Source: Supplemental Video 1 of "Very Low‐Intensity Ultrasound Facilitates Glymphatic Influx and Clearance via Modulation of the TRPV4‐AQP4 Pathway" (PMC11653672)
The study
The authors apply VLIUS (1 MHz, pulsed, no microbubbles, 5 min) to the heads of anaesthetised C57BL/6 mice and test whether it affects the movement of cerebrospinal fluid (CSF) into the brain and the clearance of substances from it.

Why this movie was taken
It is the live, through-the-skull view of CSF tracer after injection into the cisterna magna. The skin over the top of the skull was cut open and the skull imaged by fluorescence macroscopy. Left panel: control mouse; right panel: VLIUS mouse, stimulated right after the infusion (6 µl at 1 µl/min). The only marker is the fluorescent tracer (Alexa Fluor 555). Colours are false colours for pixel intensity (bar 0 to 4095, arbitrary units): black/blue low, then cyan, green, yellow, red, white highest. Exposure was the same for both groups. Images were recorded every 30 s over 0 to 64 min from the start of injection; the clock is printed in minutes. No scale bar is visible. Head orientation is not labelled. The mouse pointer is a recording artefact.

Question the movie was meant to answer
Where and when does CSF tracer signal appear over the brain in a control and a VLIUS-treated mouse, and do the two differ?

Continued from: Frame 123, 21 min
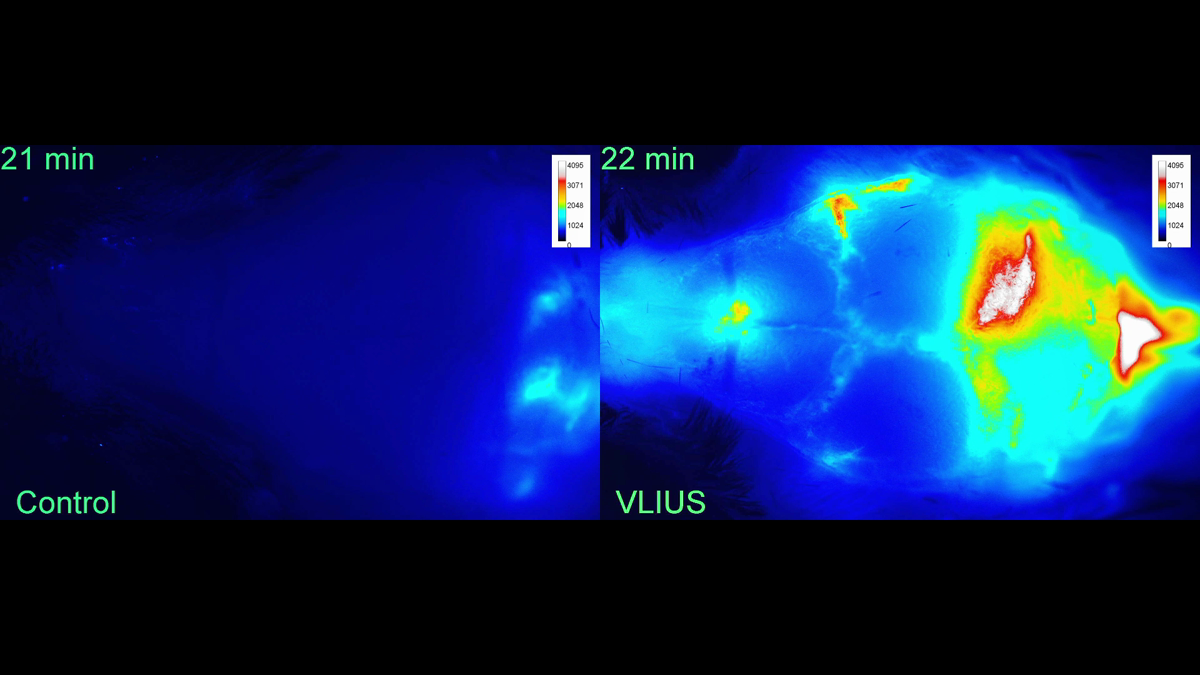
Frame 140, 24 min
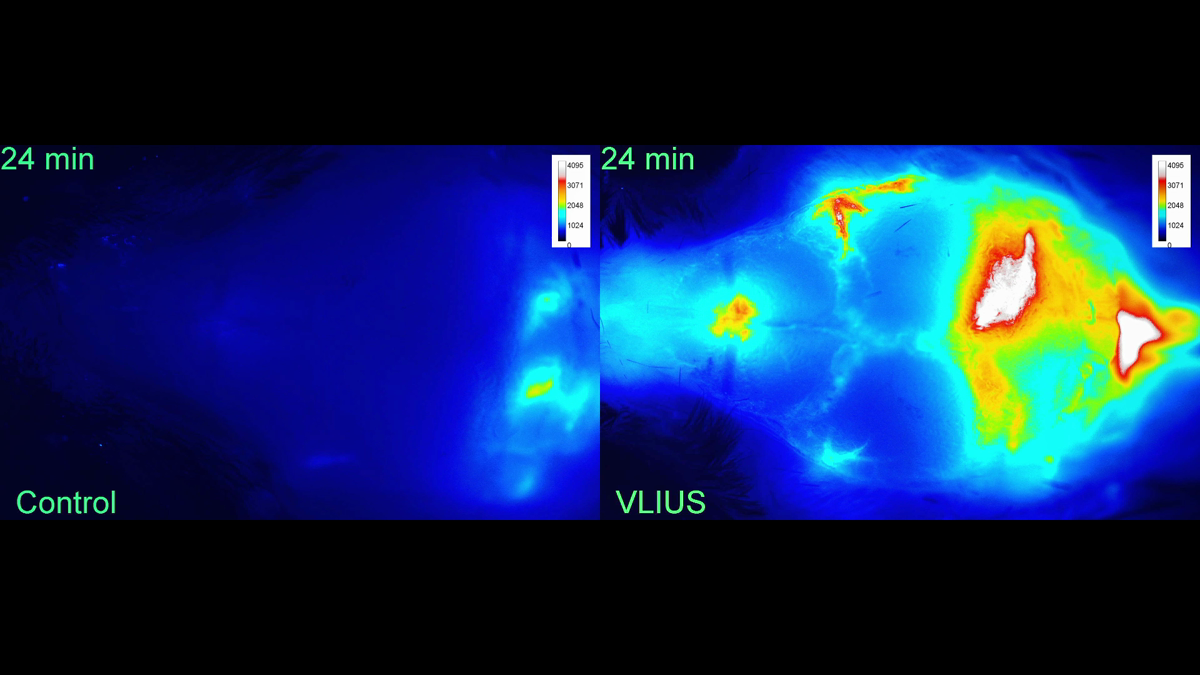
CSF tracer now reaches the front and side of the control's head, well ahead of its caudal patch. A streak at one side of the skull and a fainter, more diffuse glow near the presumed frontal midline emerge together at about 23 min. The streak soon sharpens while the glow stays blurred, as if its tracer lay deeper. No bright dorsal path links either to the patch, so tracer probably travelled beneath the brain through the basal cisterns, perhaps rising beside the middle cerebral artery.

The two sites are spaced much like the VLIUS mouse's lateral branch and frontal focus, which argues that both mice share these routes and that ultrasound did not create them. The control shows them at least ten minutes later, through slower transport or a smaller dose crossing the detection threshold later. The match also suggests that the control's injection pool lies outside the view.

In the VLIUS mouse, the frontal focus, lateral branch and both cerebellar sides keep brightening.

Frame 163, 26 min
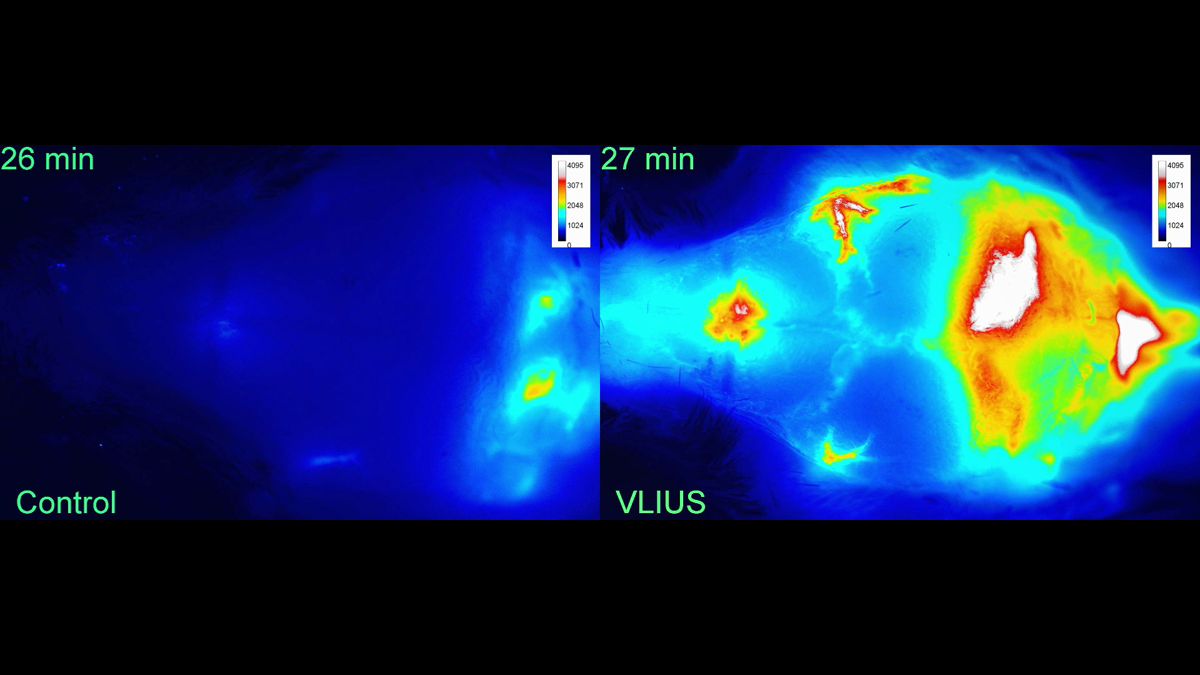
Tracer-laden CSF keeps arriving at the front and side of the control's head. At the frontal midline, a diffuse glow came first and fine, crisp spots now sharpen within it. This order suggests that tracer gathered deep, probably around the olfactory bulbs, then reached shallower spaces near dura, veins or sutures. The lateral streak brightens in place without lengthening toward the midline, so it shows filling of, or a clearer view into, one space rather than a front climbing a cortical artery. The main caudal patch gains only slowly, its smaller partner faster.

In the VLIUS mouse, the frontal focus and the lateral branch now reach saturation at their cores. The matching lateral focus on the other side brightens by about a third, and the dimmer cerebellar strip also strengthens. Both sides are therefore being supplied, with one delayed or weaker, which further weakens a purely one-sided leak. The cortical fields change little, so tissue entry remains unshown.

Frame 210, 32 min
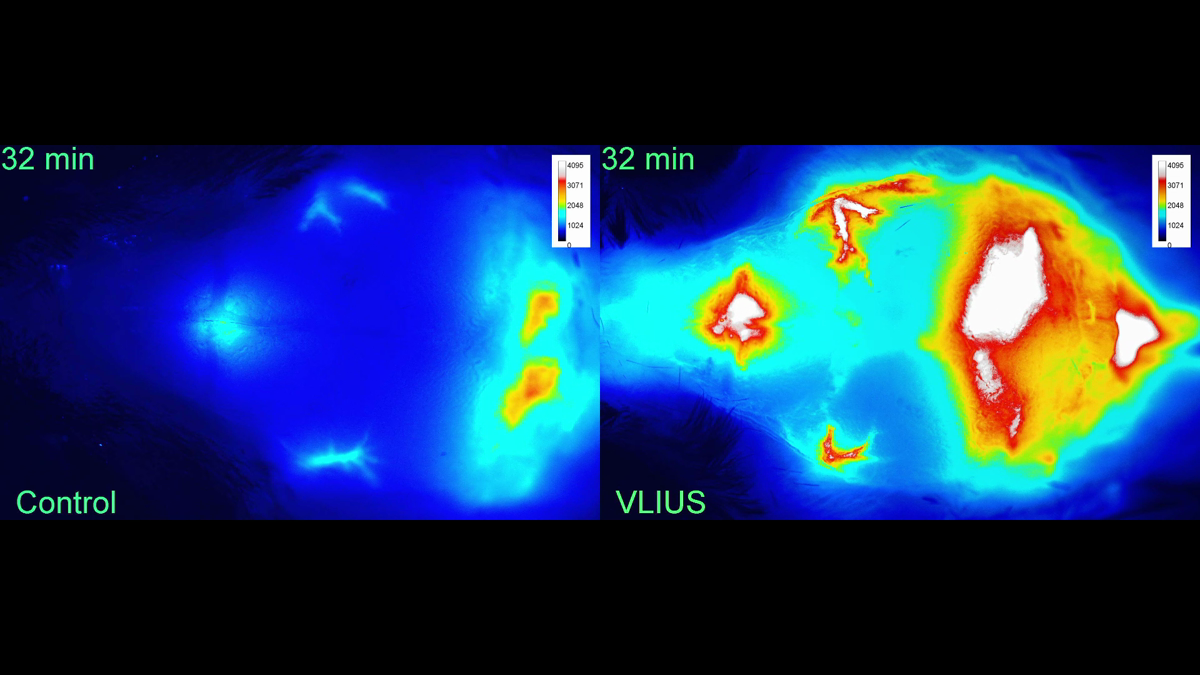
Tracer-laden CSF now reaches both sides of the control's head. The second lateral site emerges at about 27 min, some four minutes after the first, and becomes a forked streak, while the first gains fine side branches. No bright line joins either to the midline, unlike the suture-like crossing in the VLIUS mouse. These paired, branching forms restore support for CSF tracer rising beside the middle cerebral arteries, as through-skull imaging shows in other mouse work (PMC12176260), though veins or bone gaps could look similar.

The control's frontal focus brightens and widens fastest, with thin dark lines crossing it, probably blood vessels blocking light from tracer beneath. The smaller caudal focus grows to nearly match the main patch.

In the VLIUS mouse, the dimmer cerebellar strip saturates from about 31 min, confirming bilateral supply. Both cortical fields brighten by similar amounts; one stays dimmer because it started dimmer, not because its supply has fallen further behind. Scattered light or tracer over or within cortex could raise them, and this view cannot distinguish these. At matched 32 min, the control follows a similar pattern, later and weaker.

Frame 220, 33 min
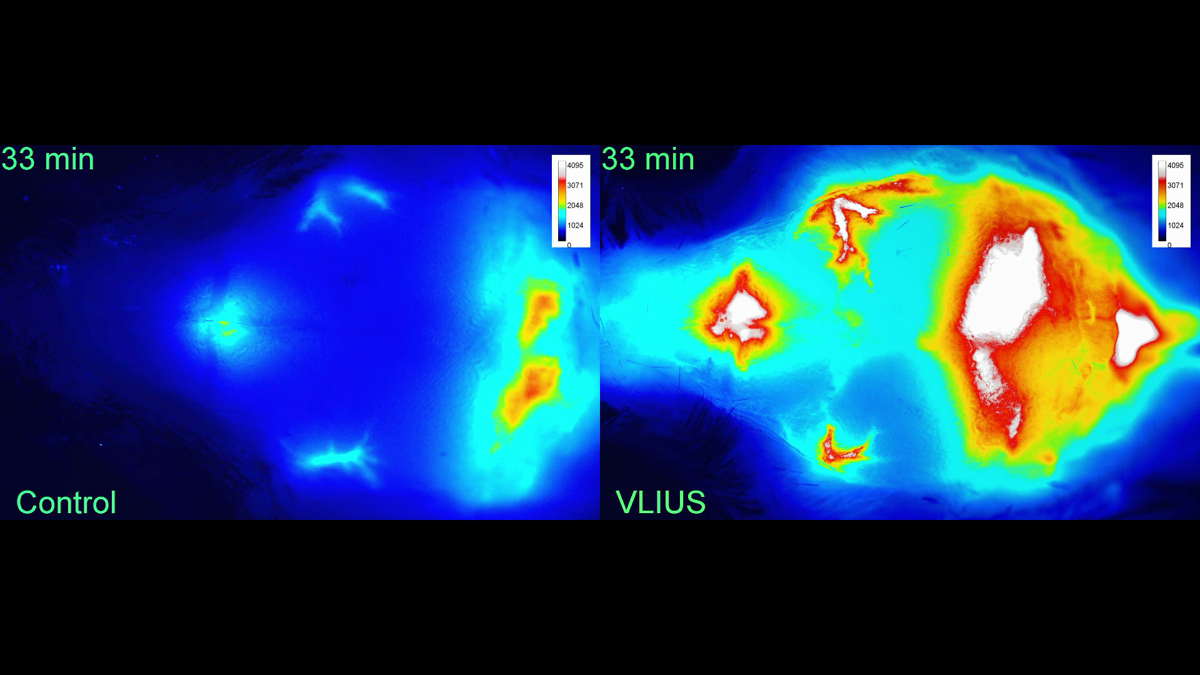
Tracer-laden CSF is still collecting in the control, most strongly at the frontal midline, some 27 minutes after infusion ended. Two small peaks strengthen there, one on each side of a thin dark midline line, while the surrounding glow brightens but spreads little. Paired peaks could be tracer in spaces flanking the sagittal sinus or its confluence behind the olfactory bulbs, with blood in the vein blocking light between them. The midline suture could split one deeper pool in the same way. The midline farther back stays dim, so supply probably still comes from below.

The two lateral sites fill unequally: the later, forked one rises by about a tenth, as large a proportional gain as the frontal focus, while the core of the earlier streak hardly changes. The side reached second is therefore catching up. The caudal foci gain slightly.

In the VLIUS mouse, the pattern is nearly unchanged, apart from slight growth of saturation in the dimmer cerebellar strip. Saturation hides any rise or fall at its brightest sites, so the animals' current filling rates cannot be compared there.

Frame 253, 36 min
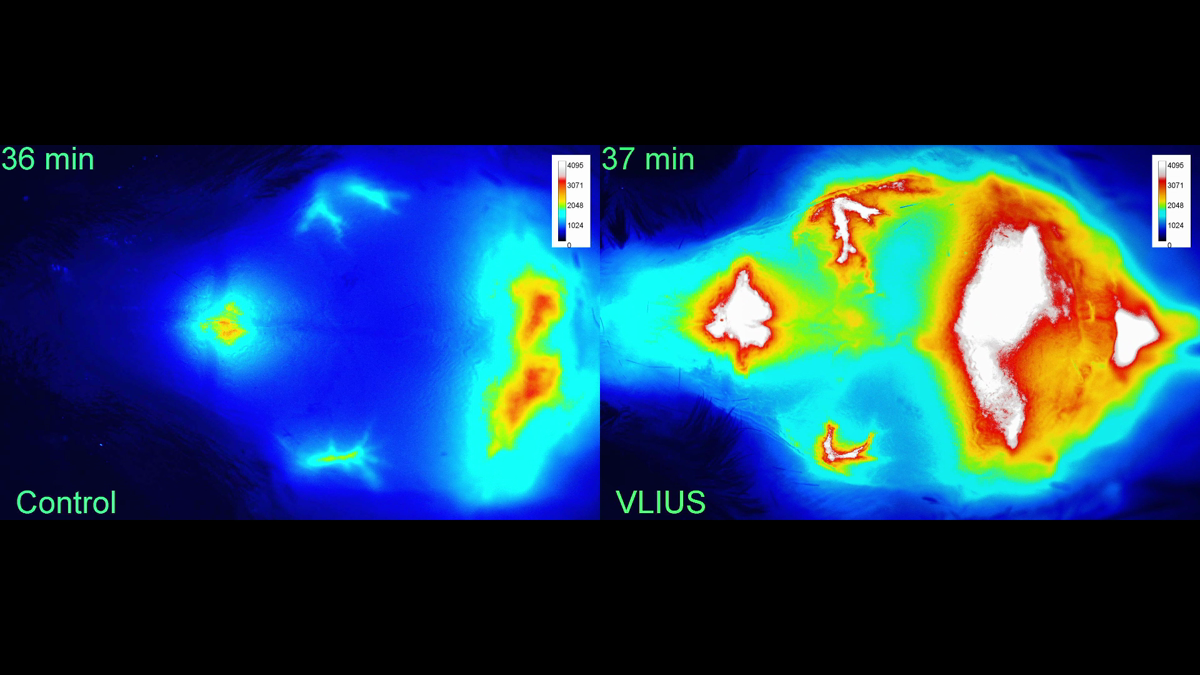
Tracer-laden CSF is still collecting in the control mainly at the frontal midline, 30 minutes after infusion ended. The two small peaks merge into one irregular focus that rises well past mid-scale, with a weaker satellite beside it. This weakens my reading of separate spaces flanking a sinus: one pool crossed by a thin shadow fits as well, though scattered light could fill a real gap. Both lateral sites also brighten along their cores, each by a fifth or more, so the probable arterial routes on both sides are still being supplied. Caudally, the foci strengthen and the space between them starts to fill.

In the VLIUS mouse, the saturated cerebellar areas join across the midline at about 36 min, consistent with continuous fluid space between cerebrum and cerebellum. They join in a 30 s step in which most of the head, but not the fur, brightens more than usual, so a small imaging change may have helped. The frontal focus enlarges, and the previously dim midline behind it brightens toward the suture-like crossing. Tracer may be spreading along parasagittal or dural spaces, although scatter from both ends could contribute. No site visibly fades, so net clearance is not yet evident.

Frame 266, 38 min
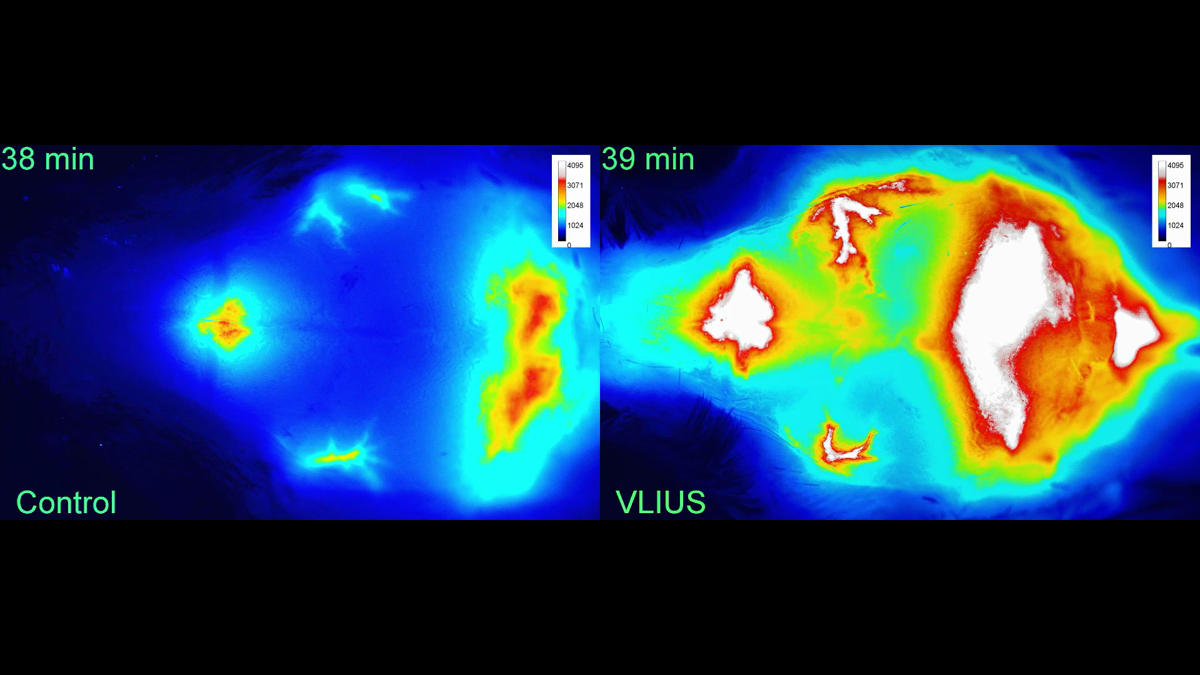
CSF tracer signal is now rising over both of the VLIUS mouse's cortical fields, including the dimmer one, although about half of the gain comes in one 30 s step across the head. In each, the dim area shrinks from its margins inward while the centre stays lowest. Tracer could be spreading inward through subarachnoid or perivascular spaces, but light scattered from the strengthening pools around the fields would give the same gradient. The two fields still differ across a fairly sharp midline border. Pure scatter should blur such a step, so tracer may be confined to one side by the falx and sagittal sinus, although the false-colour steps exaggerate edges. The saturated cerebellar bridge widens, and the weaker lateral branch saturates along more of its length.

In the control, the frontal focus still fills fastest, rising by about a sixth, against about a tenth at the lateral sites and slightly less at the caudal foci. The gap between the caudal foci continues to fill, consistent with one continuous fluid space. Its cortical fields stay dim, and neither mouse shows net clearance.

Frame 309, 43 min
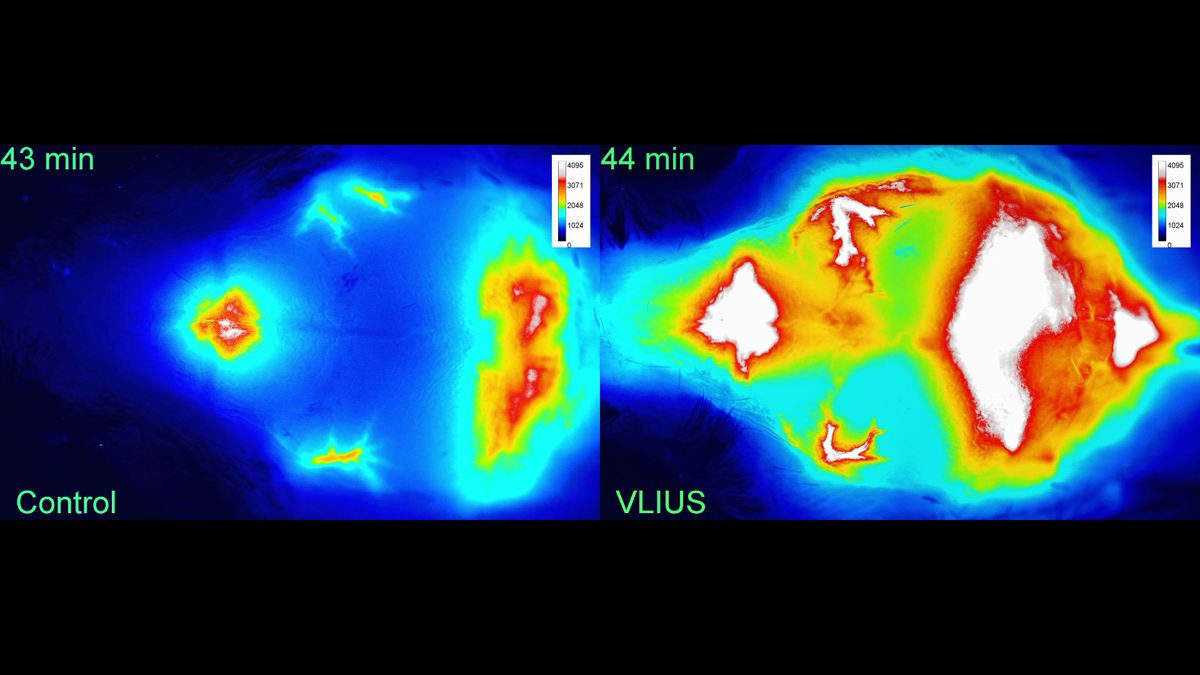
The control's CSF spaces are still filling 37 minutes after infusion ended, fastest at the frontal midline. Two small peaks there near the detector's ceiling by about 42 min, on either side of a thin line, as the focus widens. Both caudal foci develop similarly bright cores at about the same time, while the lateral streaks gain slowly in place.

The control's frontal focus reaches each level some 13 to 15 minutes after the VLIUS mouse's did: about 13 at a quarter of the scale and about 15 near the ceiling. Most of the lag was therefore set before the focus grew bright, and once filling began the control's pool rose only slightly more slowly. Late or weak delivery to the front, from slower transport or a smaller dose, explains this better than a much slower inflow throughout.

Signal over the VLIUS cortical fields rises again, and the dimmer field's centre evens out while its midline step persists. The control's fields brighten faintly. Shallow CSF spread, tissue entry and scatter remain inseparable, and no site clearly fades.

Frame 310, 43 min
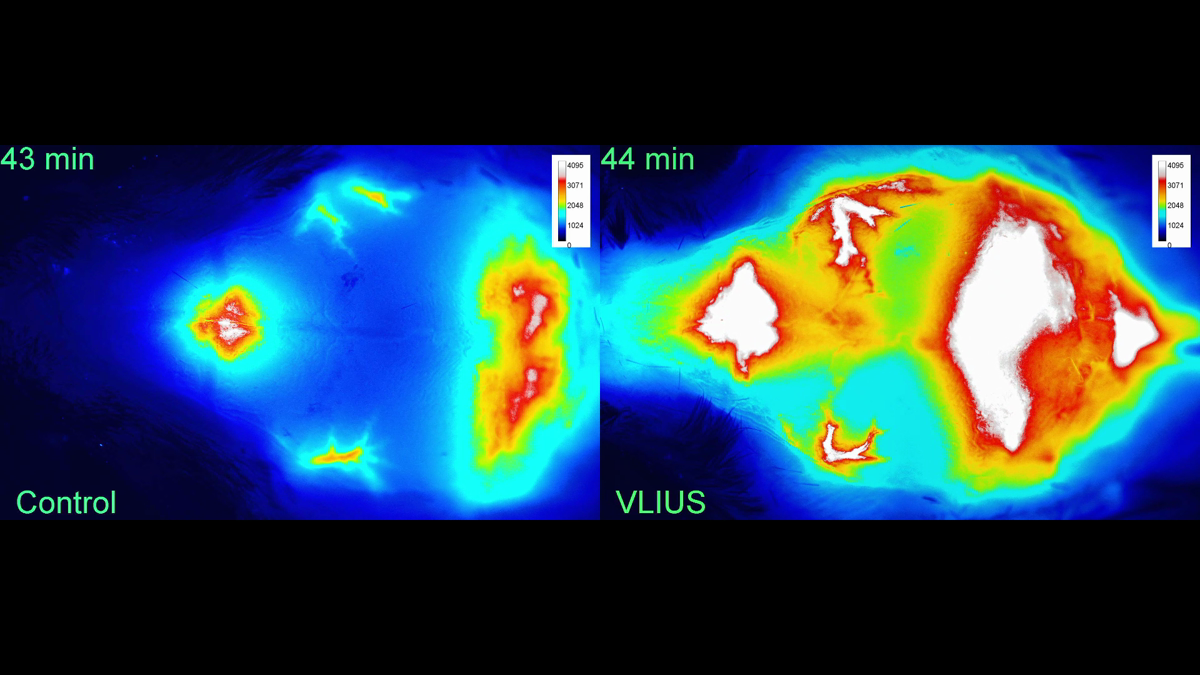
Tracer-laden CSF in the control is still collecting fastest at the frontal midline. The clock stays at 43 min, so this is one 30 s step. The near-ceiling core of the frontal focus enlarges slightly and a second small core to one side strengthens, a gain of about a twentieth, but the surrounding glow and outer border barely move. More tracer is therefore probably gathering in the same space beneath the bone, rather than spreading over the cortex. The thin line still crosses the core with bright signal on both sides, so merging is incomplete; a vessel or the suture may still be shadowing one continuous pool. The lateral streaks, caudal foci and even the cortical fields each rise by about 2%. So small and even a gain fits continued slow filling, but a slight change in light would look the same over one step.

The VLIUS mouse is unchanged at 44 min, probably the same recorded image, so it says nothing about whether its CSF supply and clearance have come into balance.

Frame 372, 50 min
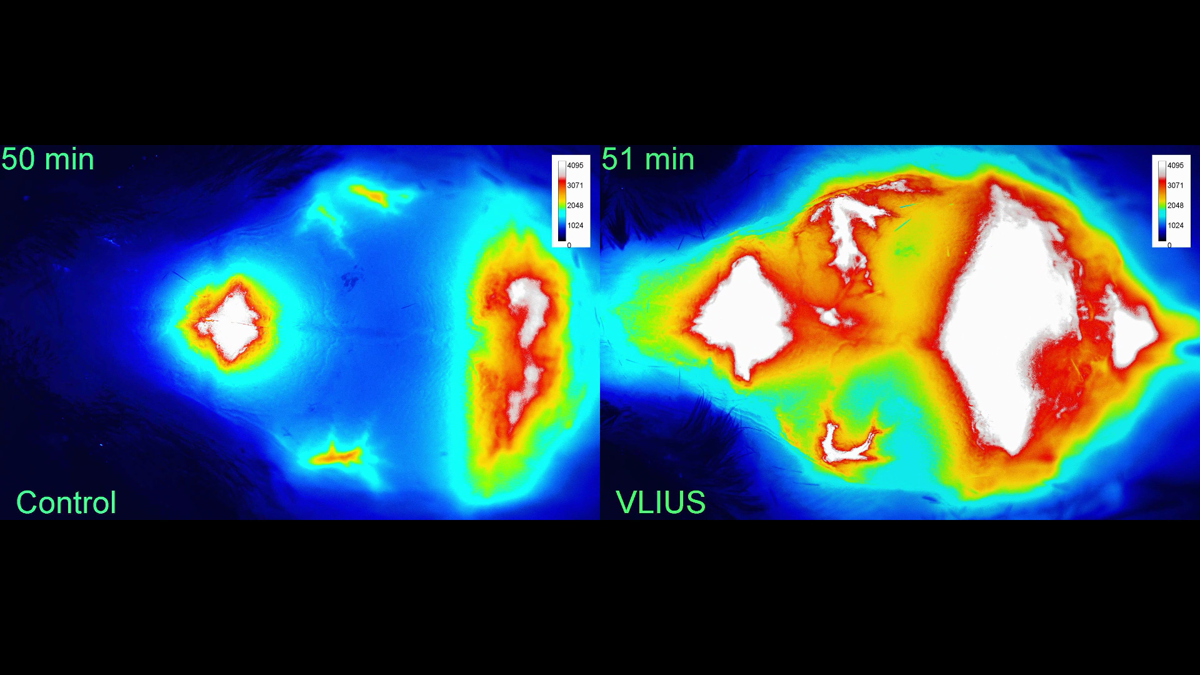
CSF tracer is now building up at a discrete midline site in the VLIUS mouse, where the suture-like crossing meets the midline. A compact spot stands out beside a broader midline glow from about 46 min and reaches saturation by 49 min, while the lateral branch lengthens its saturated part toward it. Light scattered from both ends should not make a separate peak, so tracer probably is collecting locally in dural, perivenous or sutural spaces, which weakens my earlier scatter alternative. The dimmer cortical field brightens along its midline edge, as much toward the cerebellar pool as beside the crossing; spread from either, or scatter from both, fits, and tissue entry remains unshown.

In the control, the frontal focus saturates and takes on the VLIUS focus's diamond outline, so shared anatomy or bone probably sets that shape. Its caudal cores enlarge, but the unsaturated lateral sites gain little, and the front arm of the forked one slips by a few per cent after about 45 min. Inflow and onward loss may nearly balance along these routes.

